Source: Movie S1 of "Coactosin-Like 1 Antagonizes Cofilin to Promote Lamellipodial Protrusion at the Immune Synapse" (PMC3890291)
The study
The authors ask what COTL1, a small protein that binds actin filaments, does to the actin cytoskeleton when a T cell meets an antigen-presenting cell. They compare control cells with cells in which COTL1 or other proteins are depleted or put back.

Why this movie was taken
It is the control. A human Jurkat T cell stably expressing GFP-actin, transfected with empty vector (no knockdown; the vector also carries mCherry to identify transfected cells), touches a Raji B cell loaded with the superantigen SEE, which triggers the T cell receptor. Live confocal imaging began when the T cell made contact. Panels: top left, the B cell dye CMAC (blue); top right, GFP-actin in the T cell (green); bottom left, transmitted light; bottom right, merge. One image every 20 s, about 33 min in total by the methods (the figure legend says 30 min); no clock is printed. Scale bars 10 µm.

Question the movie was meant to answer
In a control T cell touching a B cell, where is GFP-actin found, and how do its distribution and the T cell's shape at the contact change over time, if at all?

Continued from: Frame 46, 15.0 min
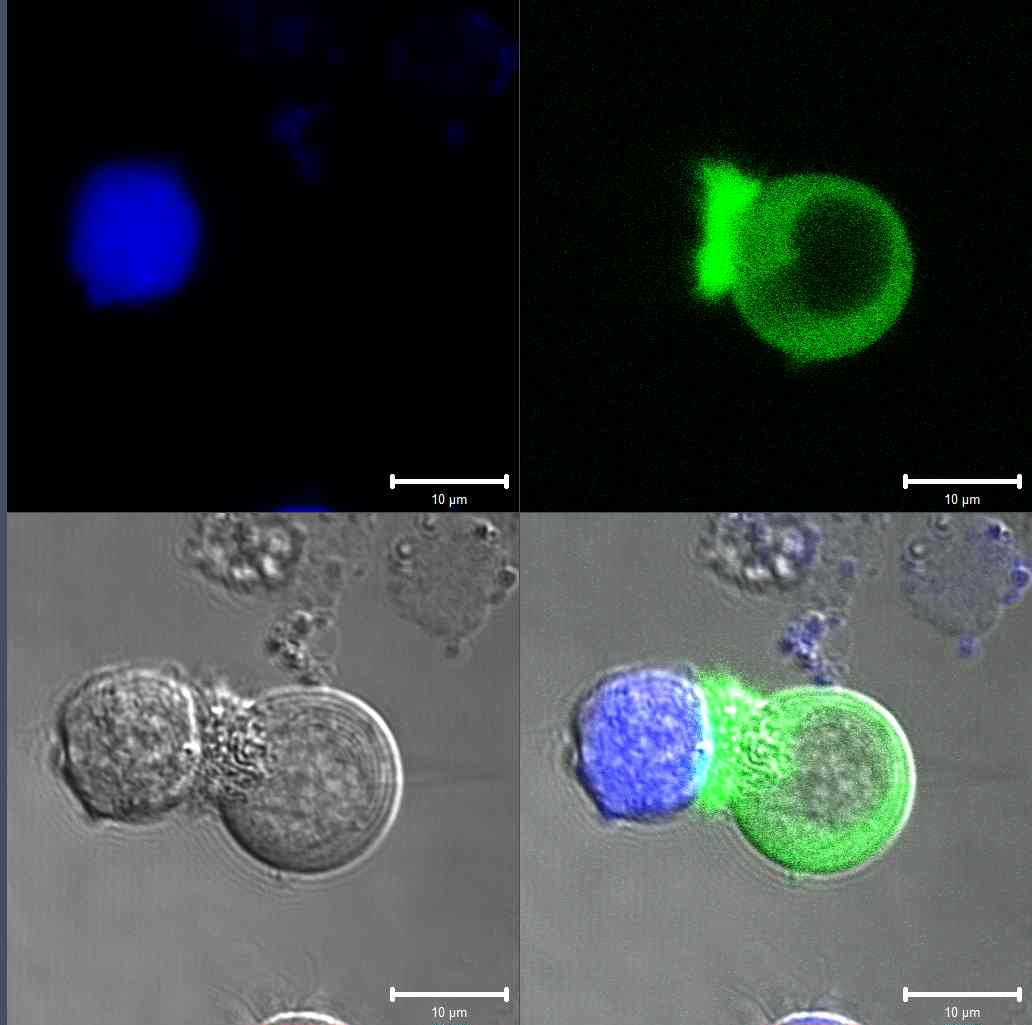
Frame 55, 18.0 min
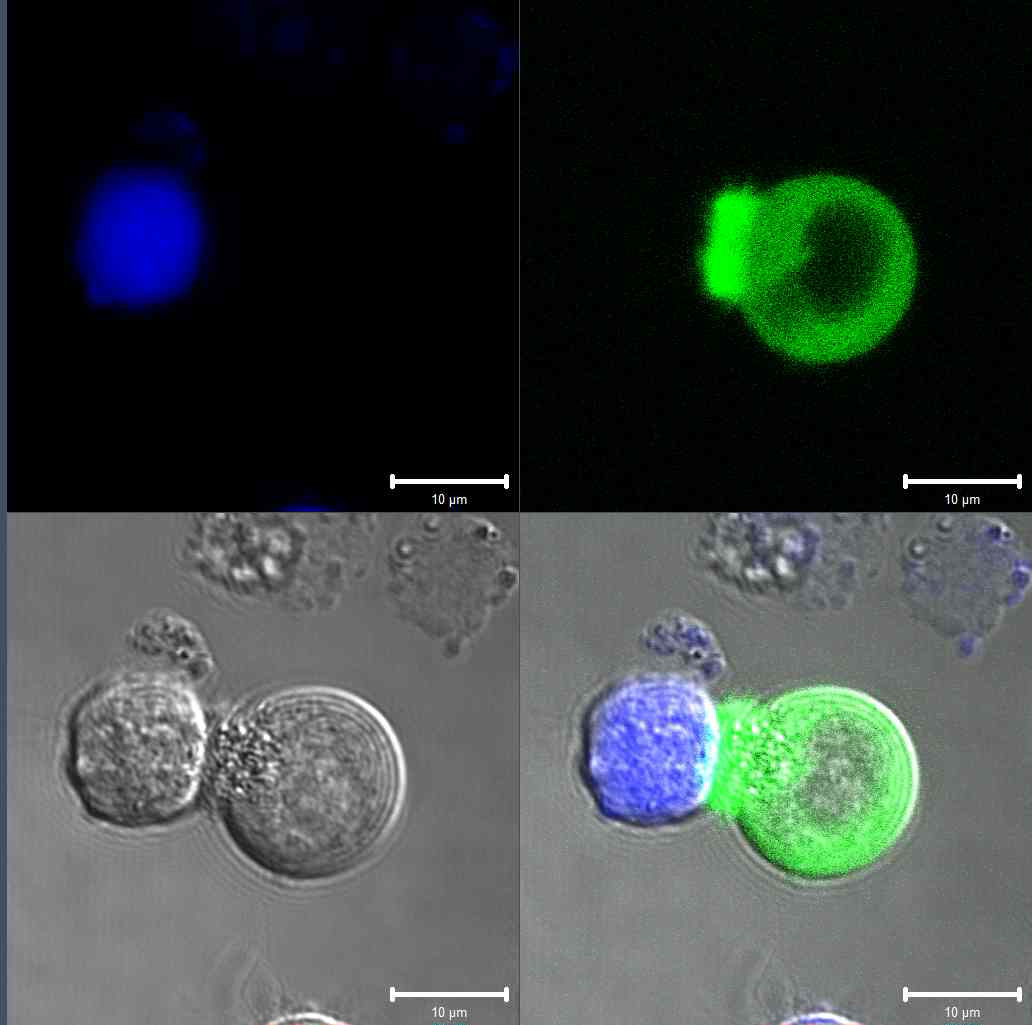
The T cell compacts its synaptic actin into a plate and then holds it nearly steady, with little spreading or ruffling. The upper flap of the GFP-actin plate withdraws by about 16.7 min while the lower end holds, shortening the plate from about 12 to 10 µm. It then barely changes to 18.0 min, with smoother edges. Assembly and disassembly are probably near balance for now, since actin can keep turning over inside a steady shape, but partly saturated signal hides internal flow and could hide a slightly thinner centre.

The B cell shifts about 0.6 µm toward the T cell, whose rear moves less than 0.3 µm the same way, so the pair draws together by about 0.4 µm rather than loosening. The granules stay clustered just behind the plate. A wedge of GFP-actin-containing cytoplasm now points from the synapse into a more sharply indented, probable nucleus. This supports sustained organelle polarisation, possibly around a docked centrosome, though a focus shift could sharpen the outline.

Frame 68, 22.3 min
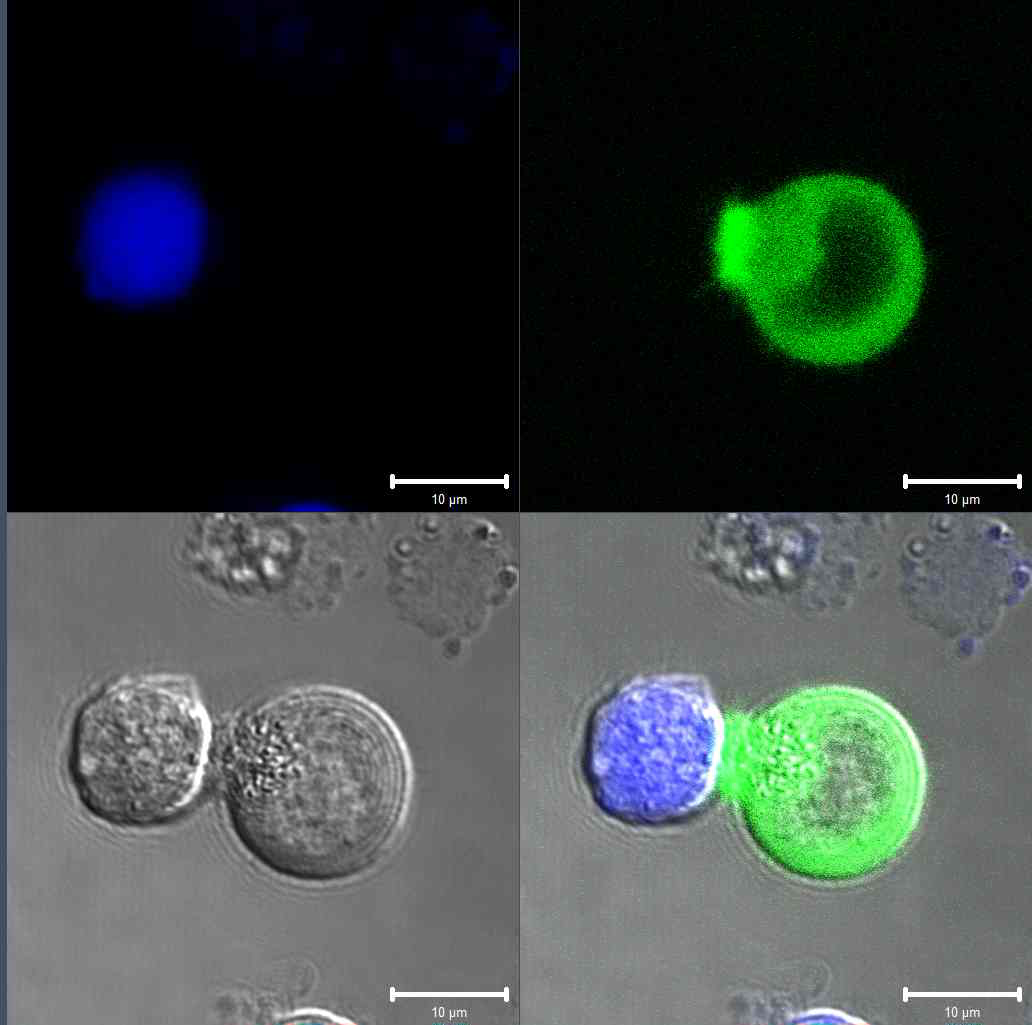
The T cell resumes contracting its synaptic actin after holding it steady for about 1.5 min. The GFP-actin plate shortens from about 10 to 8 µm by 20.0 min, then more slowly to about 7–7.5 µm, and becomes thinner. Filament loss and contraction probably outpace assembly as the contact matures. Cytoplasmic GFP-actin does not dim in parallel, which argues against bleaching, although a focus shift could contribute. A short spike at the lower edge from about 21.0 min suggests that some rim assembly continues.

The neck joining the cells narrows with the plate, but adhesion holds. The T cell's rear moves about 0.7 µm away from the B cell, and its granules now sit roughly 1 µm farther behind the interface, still grouped on the synaptic side. The GFP-actin-containing wedge there fills out into a rounded lobe, leaving the probable nucleus kidney-shaped. This fits a centrosome and organelle cluster pressing into it, so polarisation appears to persist while the actin contact shrinks.

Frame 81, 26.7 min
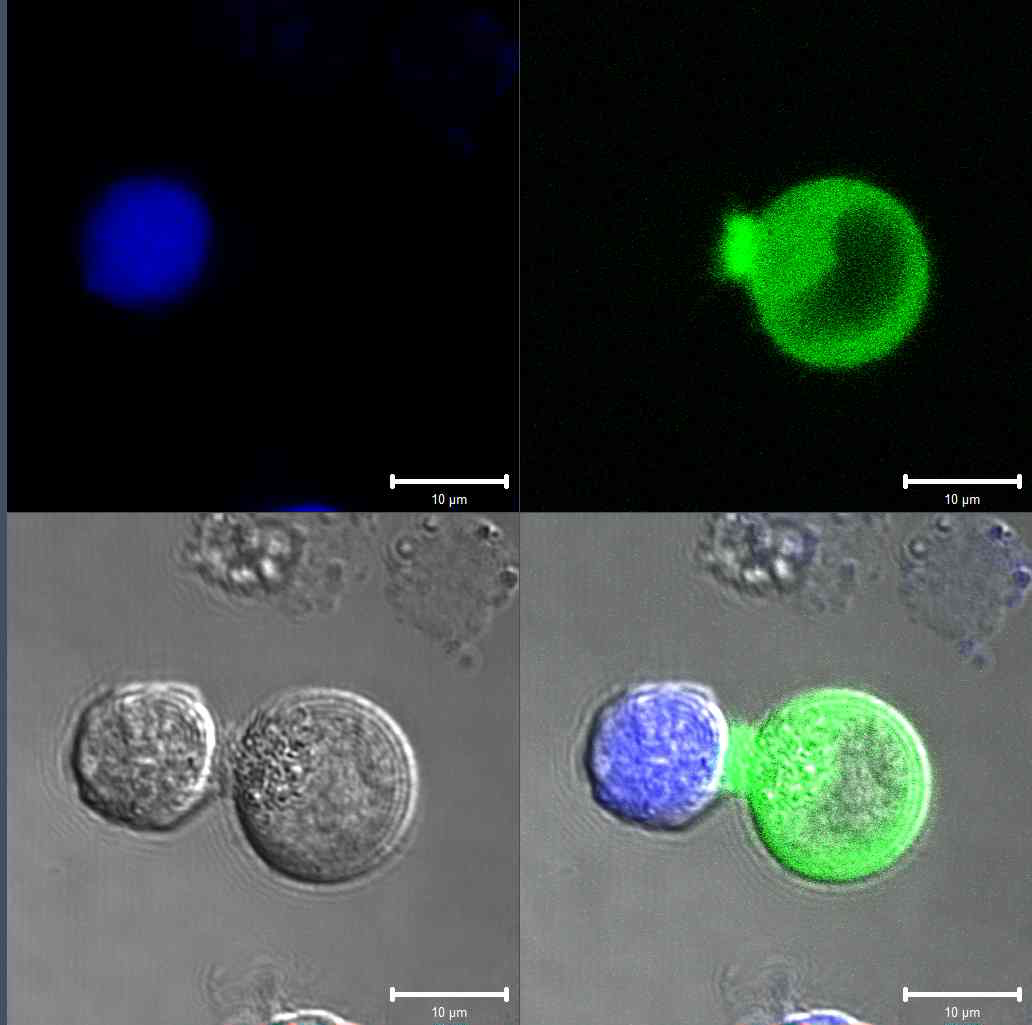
The T cell keeps contracting its synaptic actin, slowly and without the earlier ruffling, so the contact is now a small dense plug rather than a spread sheet. The GFP-actin plate shortens from about 7–7.5 to 6 µm, mostly by 25 min, and remains far denser than the rest of the cell. Net loss at its edges, probably from disassembly and inward contraction, continues to exceed assembly, although faint spikes still appear at the lower edge.

The T cell body shifts about 0.5 µm and the B cell about 0.3 µm the same way, so they separate only slightly, leaving the plug in a narrower neck; adhesion nevertheless holds. The B cell's angular corner softens but remains. It now stands above the plug, so it may be a shape left from the wider contact.

The granules loosen into a broader group along the T cell front as they follow the receding body, and stay on the synaptic side. The GFP-actin-containing cytoplasm around them enlarges, and the probable nucleus now curves beneath it as a crescent. Organelle polarisation thus persists, though less tightly focused on the contact; cell rotation or a focus shift could contribute to the nuclear shape.

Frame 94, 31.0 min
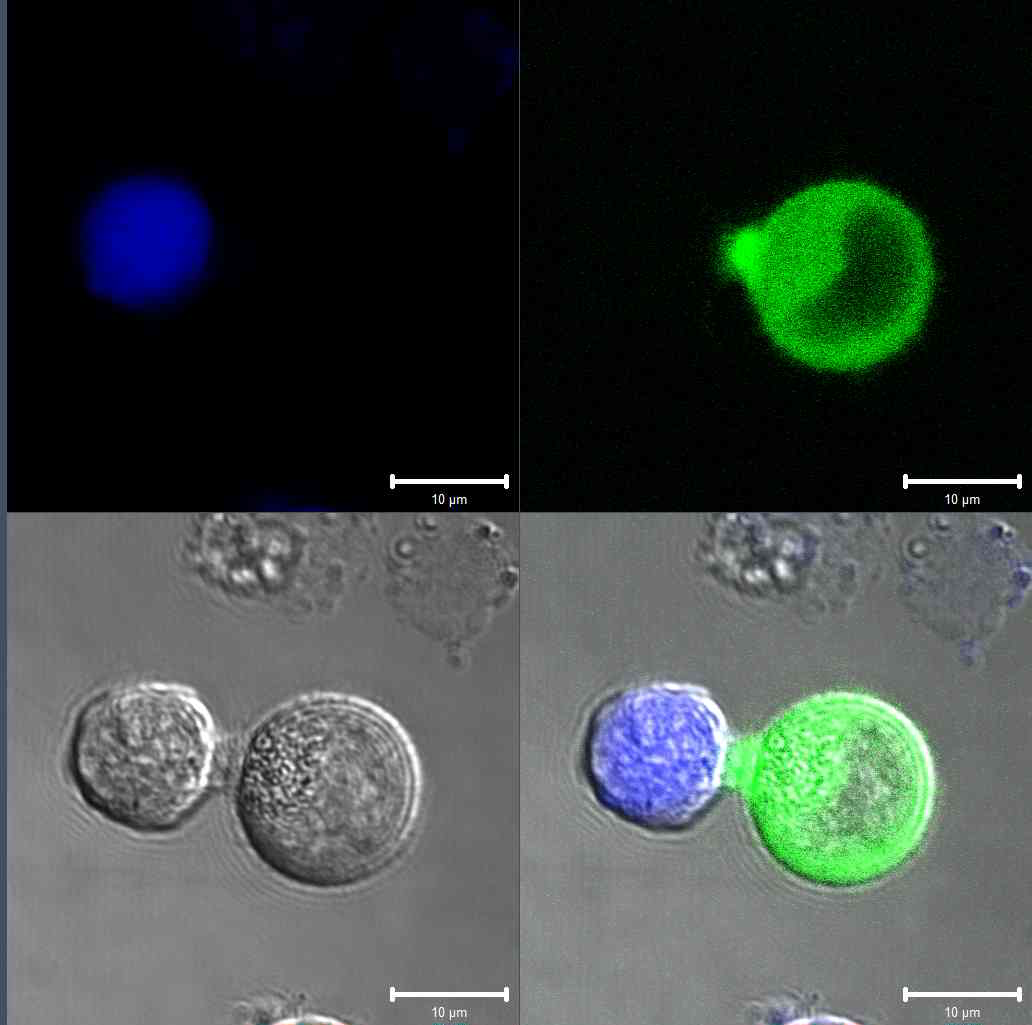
The T cell continues to shrink its synaptic actin, slowly and with no new spreading or ruffling. The dense GFP-actin plug narrows from about 6 to 4.5 µm and tapers into a cone, losing ground mainly at its upper edge. The rate is well below the early advance of the rim. Assembly at the edge has probably fallen below disassembly and contraction, perhaps as receptor signalling weakens, though a focus shift could exaggerate the loss. The cytoplasm does not dim noticeably, which again argues against bleaching alone.

The T cell body moves roughly 0.5 µm farther from the nearly stationary B cell, so the gap flanking the plug widens. The remaining neck still joins them; integrins probably help to hold it, but they are unlabelled. The granules spread a little deeper yet stay on the synaptic side, with the probable nucleus still crescent-shaped behind them. Organelle polarisation thus outlasts the broad actin sheet, while a small actin-rich contact remains.

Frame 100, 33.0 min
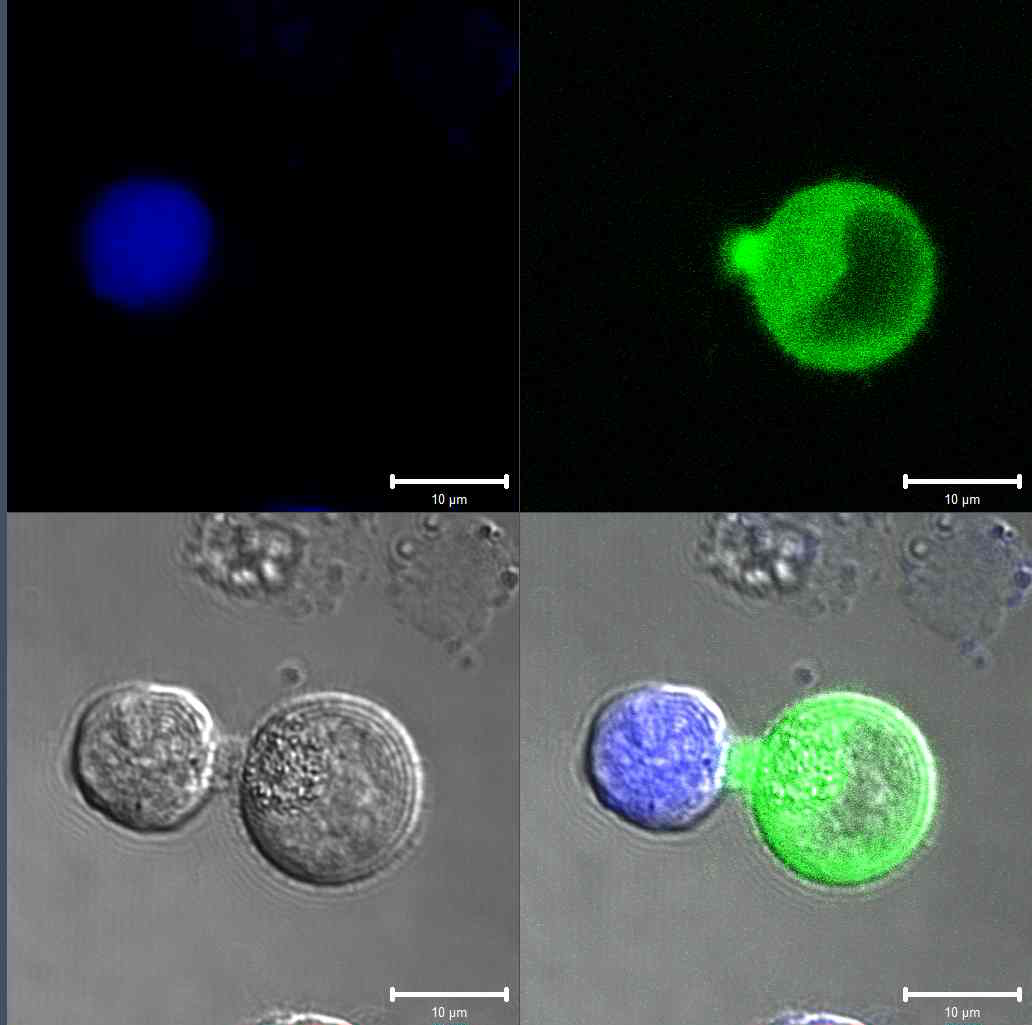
The T cell now holds its remaining synaptic actin almost steady, so the long contraction has slowed to near the limit of what can be measured. The GFP-actin plug stays at roughly 4–4.5 µm, rounding from a cone into a small knob, and shows no new ruffles or spreading. Residual assembly probably nearly balances loss, although the pause at 18 min shows that such balance can be temporary.

The neck still joins the cells, while the T cell body shifts by no more than about 0.3–0.5 µm. The granules gather into a slightly rounder cluster on the synaptic side, and GFP-actin-containing cytoplasm still indents the probable nucleus, so organelle polarisation persists; a focus shift could sharpen both.

Over the whole movie, this control cell's actin moved from a ruffling, spreading rim with intermittent central gaps to a dense plate, then a small plug. Thus, contact and polarity outlasted spreading. Whether COTL1 supports that spreading requires the depleted cells.

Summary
SEE presented by the B cell engages the T cell receptor; from other work, this drives branched actin assembly that spreads the T cell over its partner, while disassembly and contraction oppose it. At 0 min GFP-actin was already dense along the contact, especially in two flank protrusions. These advanced by 0.7 min and flared outward by 1.7 min. A central focus formed by 2.7 min and merged into a band by about 4–4.7 min; an off-centre gap opened at 6.0 min, lasted about 4 min and refilled between 10.0 and 10.7 min. Uneven ruffling continued to about 14 min. Retraction then dominated: the contact actin shortened from about 16–17 µm (10.7 min) to 12 µm (15 min), held near 10 µm (16.7–18 min), and shrank to 7–8 µm (22.3 min) and 4–5 µm (31–33 min). The T cell rounded up behind a narrowing neck, and the distance between cell centres grew from about 10 µm (4.7 min) to 15 µm (33 min). Its granules, scattered through much of the cell at contact, gathered behind the synapse within about 2–3 min, as they do around the centrosome in cytotoxic T cells (PMC4448150). They stayed on that side, with the probable nucleus behind, so adhesion and polarity outlasted spreading.

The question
GFP-actin was concentrated at the B cell contact throughout, with a dimmer cytoplasmic and cortical pool. Its distribution changed from flank protrusions (0 and 2.7 min), through uneven ruffles with intermittent gaps (2.7–10.7 min), to a compact plate (15–22.3 min) and small plug (33 min). The T cell front first spread around the B cell, then withdrew into a neck as the body rounded. The movie answers clearly for this one cell's location and shape changes. It answers only partly whether actin forms a ring or clears centrally, because it shows one optical section with partly saturated signal. It cannot show how typical this cell is, or what COTL1 contributes.

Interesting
1. The probable nucleus becomes indented on its synaptic side (15 min) and crescent-shaped (26.7–33 min). A docked centrosome and organelles may press into it. The shape is clear; the cause is uncertain, since rotation or focus could contribute. Test: label DNA, centrosome and Golgi in 3D, and inhibit dynein.

2. Cytoplasmic GFP-actin mirrors the synapse: near one edge of the cell it dims by about 40% from 0 to 2.7 min as synaptic actin builds, then rises to about 25–30% above its starting level by 33 min as synaptic actin shrinks. Assembly may draw on the monomer pool and disassembly refill it. Confidence is low, because cell thickness and focus matter, and the rise is smaller at the rear of the cell. Test: quantify whole-cell volumes with a cytosolic reference, and photoactivate synaptic actin to follow its release.

3. Spreading ends while the cells remain joined and the granules polarised. Adhesion and polarity may need less actin than spreading, or the cells may be starting to detach. I am confident of the order in this cell, but not of its meaning. Test: image longer with calcium and LFA-1 reporters, and inhibit Arp2/3 or myosin after polarisation.

